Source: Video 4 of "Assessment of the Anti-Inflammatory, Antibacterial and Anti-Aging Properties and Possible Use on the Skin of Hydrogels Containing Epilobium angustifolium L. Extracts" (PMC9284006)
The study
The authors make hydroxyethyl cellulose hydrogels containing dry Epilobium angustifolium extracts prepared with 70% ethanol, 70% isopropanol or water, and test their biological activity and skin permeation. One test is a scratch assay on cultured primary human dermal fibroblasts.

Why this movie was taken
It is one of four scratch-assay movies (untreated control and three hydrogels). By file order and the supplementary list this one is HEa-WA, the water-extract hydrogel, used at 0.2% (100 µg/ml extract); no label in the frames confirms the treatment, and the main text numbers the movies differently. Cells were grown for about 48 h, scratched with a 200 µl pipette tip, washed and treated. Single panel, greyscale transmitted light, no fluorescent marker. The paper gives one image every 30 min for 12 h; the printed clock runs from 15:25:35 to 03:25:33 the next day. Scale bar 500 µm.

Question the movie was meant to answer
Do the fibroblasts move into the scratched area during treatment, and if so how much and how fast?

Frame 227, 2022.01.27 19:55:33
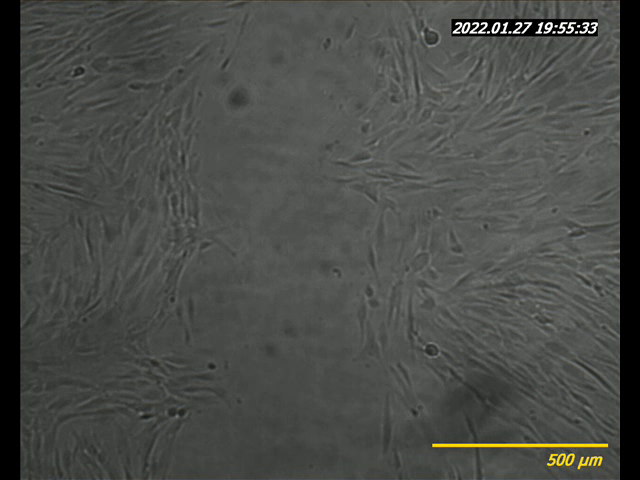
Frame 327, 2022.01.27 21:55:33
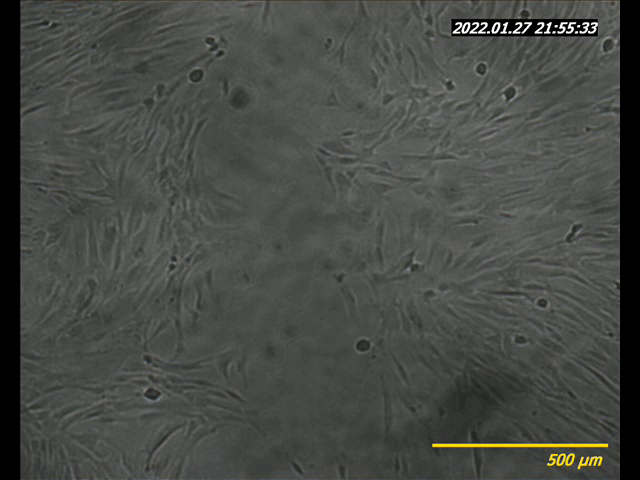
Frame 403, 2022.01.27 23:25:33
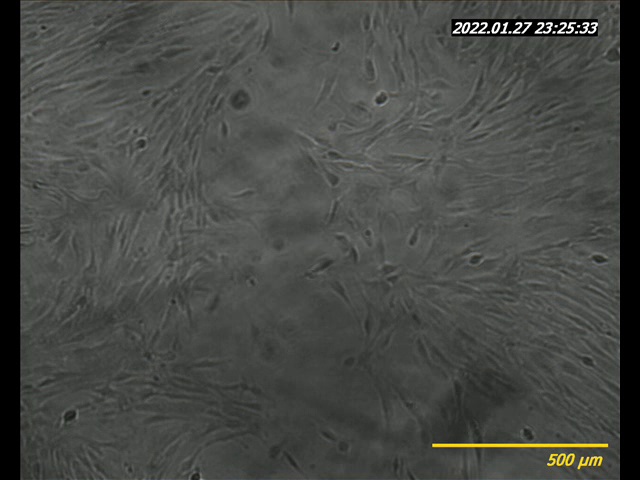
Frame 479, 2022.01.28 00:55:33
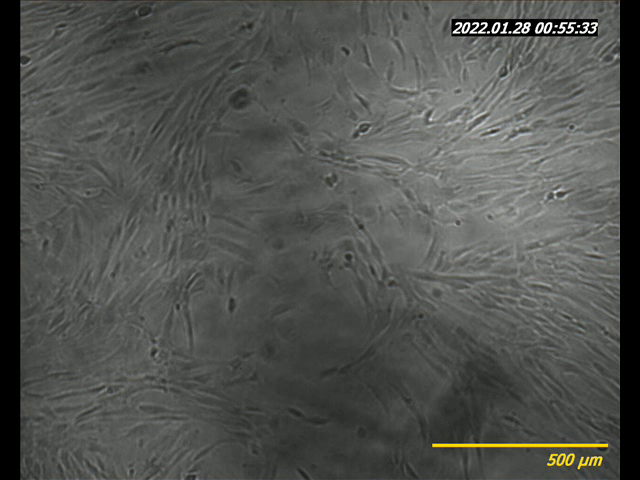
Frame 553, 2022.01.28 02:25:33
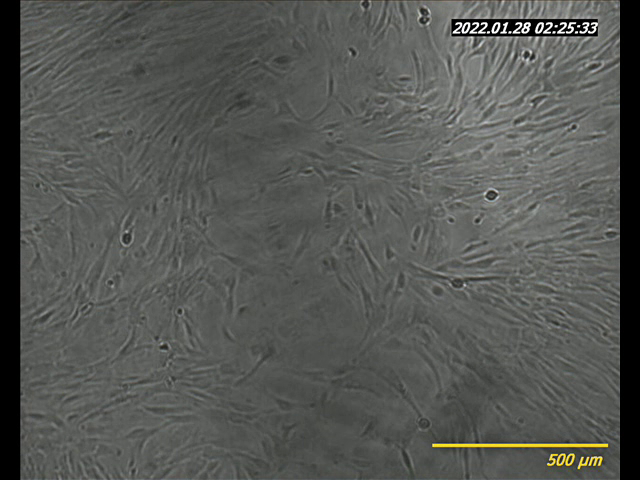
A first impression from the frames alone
Two small persistent bodies separate, suggesting the sheet behind the edge is stretched and drawn toward the wound. Seen: two compact dark dots in the right sheet can be matched by eye through most 30 min images. Between 19:55 and 02:25 the one nearer the wound shifts roughly 100 µm toward the lane, while the deeper one, about 290 µm behind it, shifts net only about 35 µm and hardly moves after about 00:25. Their separation grows by roughly 60 µm (about 20%), which shared field drift cannot produce. Inference: if the dots ride on the sheet, closure is not only single-cell crawling at the edge. Cells behind the edge are also displaced, with a gradient from edge to interior, at a near-edge pace of about 15 µm/h that resembles the per-margin closure rate. The deeper layer's stop at about the time closure levels off could mean the sheet reached a tension or supply limit. The notes measured fronts and never asked how the interior moved. Caveats: only two tracers, positions read by eye, and each dot may follow one cell rather than the tissue.

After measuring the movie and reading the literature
Drifting specks do not show a stretched sheet
One dark speck behind a wound in a layer of skin fibroblasts travels about 100 µm toward the gap, but the cells around it hardly move, so it more likely rides on one crawling cell than on a layer that is being pulled.

What cannot be tested here comes first: the movie has no label or force readout, so tension, and which cell carries a speck, stay unknown.

The first reader saw two dark dots in the right-hand fibroblast layer drift apart and inferred that the layer behind the edge is stretched and pulled inward. One of the two dots is confirmed. It moves 98 µm toward the gap between 19:55 and 02:25, after first moving about 23 µm away from it. The deeper one, my best match to the reader's description, is secure only from 21:55. From then the distance between them stays at 335-337 µm. The 63 µm growth rests on the earlier, faint stretch. The deeper dot also fails to stop at 00:25.

The reader's own test was whether neighbouring cells move with the dots. For the near dot they do not: the surround shifts +0.5 px while the dot shifts -34.6 px, and over its whole track 10 µm against 71 µm. Two structures near its path stay in place. I infer that one cell sliding past its neighbours carries it; at several times it sits at the tip of a thin process.

Across the four movies, 24 specks started more than 100 µm behind an edge. Four moved at least 25 µm inward, three at least 25 µm outward, and 17 neither. In all four inward cases the surround moved 10 µm or less. In Video1 two close specks go opposite ways. A common stretch would not do this.

Some measurements go against a simple picture of still tissue. On the left of this movie, three of three tracked specks 42-88 µm behind the edge move 39-53 µm inward, and their surround moves 28-53 µm with them, though one is a clump of doubtful identity. The upper right flows inward by 20-29 µm even at depth. In Video1 one interior surround moves 32 µm inward. These allow shared movement near an edge, but they do not show tension. Matching may also be biased toward zero by static image texture, although imposed stretch is recovered.

The paper reports only closed area. Figure S2 dates this movie's field as the untreated control, so nothing here should be tied to the extract. Motion fading behind a free edge is known in epithelium (PMC5990758), and human skin fibroblast edges advance at about 12 µm/h (PMC7991799), similar to the dot.

The dot's motion is real; the two-dot stretch is not supported. Nuclear labels would test whether single interior cells pass through a still layer.

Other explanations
1. Sheet stretched and drawn in under tension (first reader's), about 10%. For: near-dot motion; total growth near 60 µm if the weak early match is accepted; 3 co-moving left-edge dots; 20-29 µm flow in the upper right. Against: surround of the near dot does not move with it, no growth from t13, early outward motion, deeper dot moves late rather than stopping. Tension itself untested.
2. Motion graded near the edge only, produced by crawling cells, no sheet tension: about 65% as a separate fact that can hold together with the main explanation. For: left sheet 36-49 µm in the outer columns (x 170-190, lower and middle thirds), falling to 15 µm or less by x 110; right sheet at the dot's height 33 µm at x 410, 15 at x 430, about 0 at x 450-490 (t2-t22). Against: upper-right interior flow, and -17 µm at x 550 in the dot's own band, are not a smooth decay.
3. Dot moved over cell surfaces or as loose debris, about 12%. For: a second speck appears near (490,217) at t19 and specks come and go on the same route. Against: mostly one-way travel for over 6 h.
4. Field drift, under 2%: 2-3 px and opposite.
5. Swapped identity: near dot under 3%; deeper dot before t13 about 40%.

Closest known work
Nearest opened: PMC5990758, MDCK epithelium: velocity near zero far from the front, higher near it, sometimes negative behind; it cites earlier work that velocity falls with distance, and itself finds dependence on density. Same: motion fades behind the front. Differs: coherent epithelial flow over millimetres; here loose fibroblasts with mixed interior motion.
PMC7991799 (opened): primary human skin fibroblasts close scratches at constant speed, edge about 12 µm/h; the near dot goes about 15-16 µm/h. Edge only, no interior tracers.
PMC7529912 (opened in passages): dermal fibroblast wound chip; passages found give no interior motion.
Not opened: PMC3167843 (tension in a wounded epithelial sheet, abstract), PMC4109844, PMC7996888.
Left as new: nothing secure.

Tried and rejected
Spot linking over the whole field first gave mostly lane debris (a check failed on a library error). Drift from large out-of-focus blobs failed, so small lane debris was used. Exact zeros in raw flow near the dot led me to test for a fixed pattern; it exists (sd 0.38 of 0.80), but flow profiles and surround shifts stay similar after its removal. Cumulated flow at the three dots gave -6, +7 and +11 µm. My first version said the tissue behind the edge was nearly still everywhere; a check showed this is too broad, because left-edge dots move with their surround and the upper right flows inward.

